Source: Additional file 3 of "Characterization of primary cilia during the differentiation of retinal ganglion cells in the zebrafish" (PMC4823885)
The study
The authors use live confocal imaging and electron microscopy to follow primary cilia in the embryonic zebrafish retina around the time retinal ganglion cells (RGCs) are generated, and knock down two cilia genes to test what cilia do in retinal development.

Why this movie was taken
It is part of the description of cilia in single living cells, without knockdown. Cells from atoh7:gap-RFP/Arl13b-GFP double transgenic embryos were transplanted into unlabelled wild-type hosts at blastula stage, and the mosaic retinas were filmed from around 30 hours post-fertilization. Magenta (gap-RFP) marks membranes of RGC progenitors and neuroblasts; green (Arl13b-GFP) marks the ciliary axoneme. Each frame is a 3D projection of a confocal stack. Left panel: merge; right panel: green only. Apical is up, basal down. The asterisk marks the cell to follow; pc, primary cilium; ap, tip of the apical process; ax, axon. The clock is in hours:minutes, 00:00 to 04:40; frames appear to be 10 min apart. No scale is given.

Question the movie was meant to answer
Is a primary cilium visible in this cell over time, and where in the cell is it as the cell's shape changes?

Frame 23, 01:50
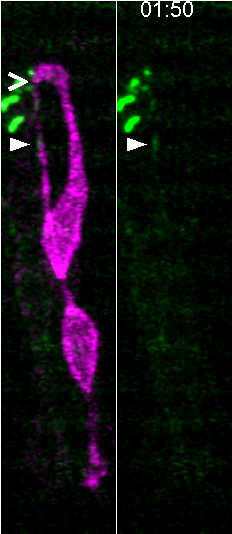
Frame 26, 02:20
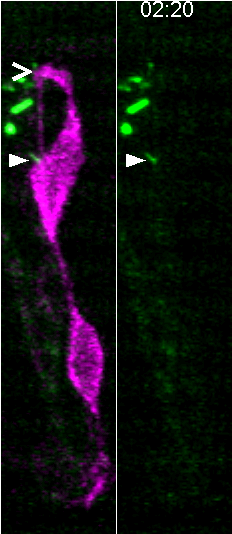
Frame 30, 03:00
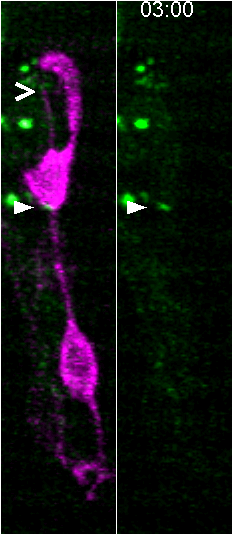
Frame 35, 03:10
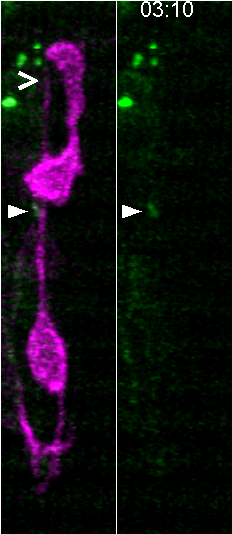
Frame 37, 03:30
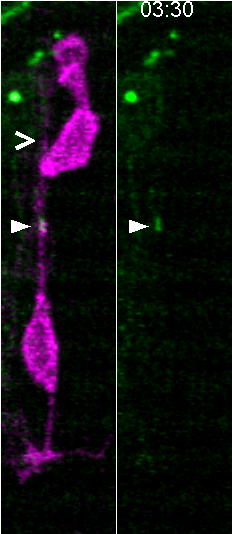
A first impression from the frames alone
The process looks thin and dim above the cilium but stays brighter below it, as if collapse follows the cilium. Seen: at 01:50-02:10 the process is dimmer above the Arl13b-GFP signal than below it. From 02:20 the part above is a thread, while from 02:40 the part between sister and marked soma is clearly brighter. At 03:30-04:00 only a very faint trace remains above the labelled tip. Inference: the centrosome may carry the microtubule support of the process with it, so that the abandoned distal segment thins and then loses its hold, making cilium departure a cause of detachment. Alternatives: processes normally taper, and the sister soma hides the actual transition for about an hour.

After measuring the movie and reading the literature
Retinal neuron's tether dims shortly before letting go
In one young retinal neuron, the top of its tether to the tissue surface lost membrane signal about 20 minutes before it visibly let go, but the dimming did not reliably begin at the cilium, so this cell does not show that the departing cilium makes the tether collapse.

The tests that could establish the proposed cause, a centrosome or microtubule label and trapping the centrosome apically, cannot be run on this movie. Everything below concerns one cell.

A newborn retinal ganglion cell is tethered to the apical surface by a thin process and later lets go. Here the Arl13b-GFP signal is marked well below the tip from 01:20, and the tip descends from about 03:00. The authors report this order in two cells and plot this one's timing. The first reader added that the process is dim above the cilium and brighter below, as if the cilium carried the support away.

I summed membrane signal across the traced process. In 3 of 6 early frames (01:20, 01:50, 02:10) signal above the cilium is 0.36-0.59 of that below, with the sharpest break at the cilium. In the other three it is 0.86-1.05. The cilium position beats random positions only marginally, p 0.04-0.06. A taper was already present in 7 of 7 earlier frames, though I cannot exclude an undetected cilium then.

From 02:40 the attached distal thread dims to about 0.7 of its earlier value relative to the soma. This holds for three lengths and with or without normalisation, p 0.0001-0.011, but the cut was chosen afterwards, frames are not independent, and raw values in the first two time points are equally low. It starts 80 minutes after the cilium was marked below the tip and 20 minutes before visible release. The neighbour's soma hides the join during this time.

At 03:30-04:20 both flanks of the cilium are visible. The ratio is 0.68-0.98, no different from random positions (p = 0.35), while the same test detects an injected 0.6-fold dimming. A weaker local difference remains possible. The faint trace the reader noted lies above the retracting tip, not at the cilium.

In Additional file 2, whose cell loses its visible cilium before detachment, neither raw nor soma-normalised distal signal falls before release. So dimming is not a general step, but this does not refute the reader's idea, because that cell's cilium did not descend. Additional files 1 and 4 could not test it.

I favour tapering with late distal loss of signal before release; stretching or membrane redistribution is a guess. Loss of microtubule support is untested, and GFP-centrin stayed with the retracting tip in 20 of 20 such cells (PMC1636330). Chick work already links centrosome and microtubules to delamination (PMC5653239). What is left as new is an unreplicated dimming in one tether, of low interest.

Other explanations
1. Cilium/centrosome departure removes microtubule support, so the distal part thins and releases (first reader). For: order of events, cilium low at 01:20, dimming 02:40, release 03:00; break at the cilium in 3 of 6 early frames. The one cell whose cilium vanished instead (Additional file 2) did not dim, which this idea also permits. Against: late frames show no comparable step; taper is older than the marked cilium; GFP-centrin stayed with the retracting tip in 20 of 20 RGCs (PMC1636330). The tests it needs (centrosome and microtubule label, holding the centrosome apically) cannot be run here. As a cause about 8%; as mere coincidence of an early step with the cilium about 20%.
2. Projection, overlap and noise: f22 and f24 lack the step between frames that have it; the join is hidden for about an hour. Against: five consecutive low distal values under all nine measures. About 25%.
3. Bleaching or display change: soma median stable from f10 (145-170) and lower piece stays bright. Below 5%.
4. Thread and lower process belong to different cells: not testable without z-slices; about 7%.

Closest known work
Nearest: PMC4823885 (source, opened): same cell; cilium descends before detachment, timing plotted. Left as new: only the distal dimming from 02:40 in this one cell. 
PMC5653239 (opened): chick/mouse; microtubules maintain junctions, the centrosome moves through an actin-microtubule tunnel and is required for delamination. Nearest to the proposed mechanism; acts at the end-foot, thinning of a long abandoned segment not found in the passages read. 
PMC1636330 (opened): zebrafish RGCs; centrin stays with the retracting tip, 20 of 20. 
PMC7252506 (opened): chick; Arl13b particle kept at the tip after abscission; order differs. 
PMC5767219 (review, opened): centrosome, cilium and stabilised microtubules lie in the RGC apical process. 
PMC5945229 (abstract only): prospective neurons reduce apical surface before delaminating.

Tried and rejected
Bleaching or display drift. A cilium-centred step throughout. Thinning as a general prelude to detachment: absent in the 1 comparable cell, with and without soma normalisation. The neighbour's process as taper control: upper/lower 0.54-1.08, too variable. Locating the cilium before 01:20 from green on the path: f13 y192, f14 y97, f15 y143, so only f15 (01:10) is plausible; earlier descent is not excluded. Lower thirds of Additional file 2 paths in f12-17 cross near the soma and were not used. Its soma region partly saturates (up to 20% of pixels), which can inflate its normalised values, but the raw values do not fall either.

